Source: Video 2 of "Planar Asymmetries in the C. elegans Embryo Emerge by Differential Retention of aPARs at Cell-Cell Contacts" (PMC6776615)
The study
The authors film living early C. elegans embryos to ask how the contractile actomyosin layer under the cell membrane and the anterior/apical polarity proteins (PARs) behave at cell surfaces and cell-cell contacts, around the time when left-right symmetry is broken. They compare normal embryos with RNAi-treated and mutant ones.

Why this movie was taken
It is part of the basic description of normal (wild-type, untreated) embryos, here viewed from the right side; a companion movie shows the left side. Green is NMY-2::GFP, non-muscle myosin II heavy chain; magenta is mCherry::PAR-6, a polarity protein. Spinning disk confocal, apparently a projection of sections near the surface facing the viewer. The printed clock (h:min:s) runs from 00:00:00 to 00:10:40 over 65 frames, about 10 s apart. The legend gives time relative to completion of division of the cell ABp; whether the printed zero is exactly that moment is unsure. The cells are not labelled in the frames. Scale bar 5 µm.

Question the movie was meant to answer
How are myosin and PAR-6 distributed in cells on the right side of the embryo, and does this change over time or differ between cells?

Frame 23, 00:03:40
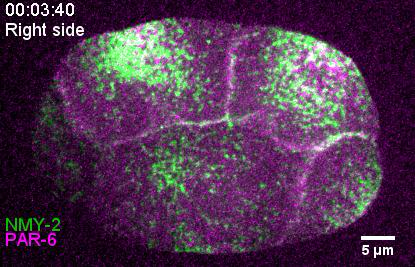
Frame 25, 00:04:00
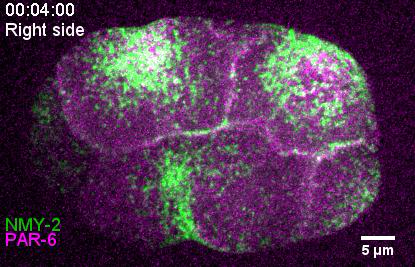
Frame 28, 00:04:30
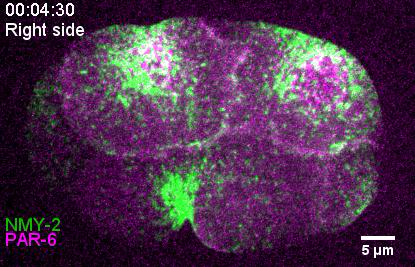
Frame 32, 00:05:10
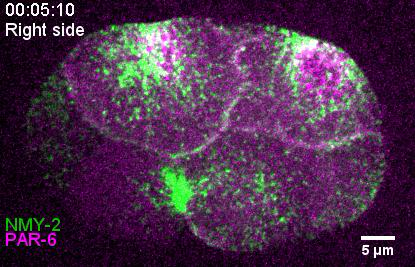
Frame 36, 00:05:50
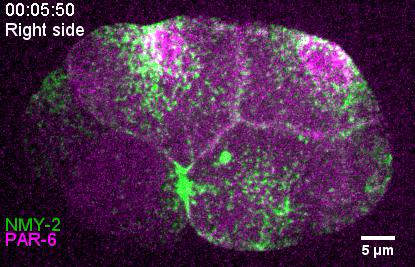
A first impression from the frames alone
PAR-6 forms a core that is relatively poor in myosin, after first overlapping with it. In ABar, PAR-6 puncta first appear inside the myosin mesh (about 3:00 to 3:40). They then condense into a compact core with NMY-2 mainly at its flanks (4:00 to 5:50), and MS later shows a PAR-6 core beside a myosin arc. In the zygote and in gastrulating cells, anterior/apical PARs are usually linked to more actomyosin, so local anti-correlation within one cap is unexpected. Possible causes (inference): PAR-6 locally lowers myosin once it is dense enough, myosin dissolves first at the flow's convergence point, or the two sit at different depths (membrane folds, microvilli or subapical vesicles) and only look sorted in projection.

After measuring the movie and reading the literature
Polarity protein PAR-6 separates from surface myosin
In early worm embryos a polarity protein gathers into a patch at the cell surface and separates from the motor protein myosin, which stays around or beside it; this is real but is already a main result of the paper the movie came from.

As outer cells of the early worm embryo pull their surface layer inward, myosin collects on each exposed face and PAR-6 follows. The first reader saw the two then separate. Of the three caps named, one shows this clearly, one partly and late, and one does not show it as anti-correlation.

The clear case is ABar, upper right (orientation). PAR-6 first lies within the myosin mesh (correlation about +0.6 at frames 19-21). A hole then appears: central myosin is 0.48 of its surrounding ring at frame 25 and 0.22 at frame 34, with PAR-6 still high. The same search in ABpr gives 0.62-0.81. ABpr has a myosin crescent beside a core that stays positively correlated until about frame 43. In MS the peaks are offset by 3-5 µm while the local correlation is weakly positive until frame 59. Clipping and bleed-through would not make the hole; depth cannot be tested.

The left-side wild-type movie repeats it (1 of 1): in ABpl tracked central myosin is 0.24-0.49 of the ring from frame 14, far below other positions in the cell, as PAR-6 doubles.

What causes it is untested. All three perturbed movies show a myosin-poor centre without a dense PAR-6 core, so dense PAR-6 is unlikely to open it. But the gsk-3 and cdc-42 discs are also poor in PAR-6 and may be a nucleus or a cap top outside the stack; only early pac-1, one embryo, is clean. There, myosin later fills the centre just as some PAR-6 arrives, which counts against PAR-6 simply keeping myosin out. PAR-3 still gathers in cdc-42 and pac-1 embryos, so the wider polarity complex is not excluded. The gsk-3 disc without a ring also counts against flow as the only cause.

The observation is the source paper's own. Its abstract states that flow leads to 'unmixing from apical myosin'. Its Results describe the ring in ABpl and crescents in ABpr and MS, cite this movie, give the 50 s lag and 85 s persistence, and make the contrast with the one-cell embryo that surprised the reader. Fig. 1C plots the myosin dip under PAR-6; Fig. S1 shows ABpr and MS over time and draws the pattern in ABar as well; Fig. 8 models it. The nearest other paper opened, on fly neuroblasts (PMC8641948), shares only the transport by flow. Searches found no closer report. The finding is real in part, and already published.

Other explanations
1. PAR-6 lowers myosin once dense. For: depletion and density rise together in ABar and ABpl; paper reports ring collapse in 22% (n=9) of cdc-42 RNAi and of pac-1 embryos. Against: myosin-poor centres without PAR-6 enrichment in 3 of 3 perturbed movies; pac-1 myosin fills while PAR-6 is modestly raised. As opening cause about 5%; as a helper in maintenance about 25%.
2. Another aPAR, or the whole cap, excludes myosin. For: PAR-3 fills the centre in wild type, cdc-42 RNAi and pac-1. Against: pac-1 myosin refills where PAR-3 sits; PAR-3 in wild type starts as a hollow ring too (different embryos). About 12%.
3. Myosin dissolves first at the convergence point. For: PAR-6 outlasts myosin (paper, 85 s). Against: in ABpl the centre is already low while the ring rises. Sole cause about 10%.
4. Depth, nucleus or missed cap top in projection. For: a disc poor in both channels in gsk-3 and cdc-42. Against, in wild type: PAR-6 is high in the same place, so that cortex was imaged; repeats in ABar and ABpl. About 10% as main cause in wild type; about 50% for the gsk-3 and cdc-42 discs.
5. Saturation, bleed-through, display scaling: would hide the hole. About 2%.
(Probabilities overlap, as several can act together.)

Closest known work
PMC6776615 (source, opened; relevant Results read): same strain, stage, cells and this movie; reports, plots and draws the unmixing. Left as new: only my per-cell numbers for ABar, ABpr and MS.
PMC8641948 (opened, passages): actomyosin flow gathers aPKC into a cap in fly neuroblasts; same transport logic; the passages read do not report a myosin-poor core.
PMC5563072 and PMC11383301 (abstracts only, not opened): aPKC and PAR-3 assemblies in the worm zygote; no myosin-poor core mentioned.

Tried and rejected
Profiles about the PAR-6 maximum: landed on contacts or rim; kept only for saturation. Half-maximum mask: includes ABar's rim and understates the hole. Free minimum search: jumped in pac-1 after frame 23, so replaced by tracked centres with a positional null. A claim that the wild-type ABpl hole precedes PAR-6 is withdrawn: tracked, the centre at frame 12 (0.56) is not below its null (0.54) and PAR-6 is already 1.19. A claim that ABar's ring is new is withdrawn: Fig. S1F draws ABar. A claim that gsk-3 has no myosin-poor centre is withdrawn. Videos 6, 7, 8, 10, 11 not opened (limit of five).

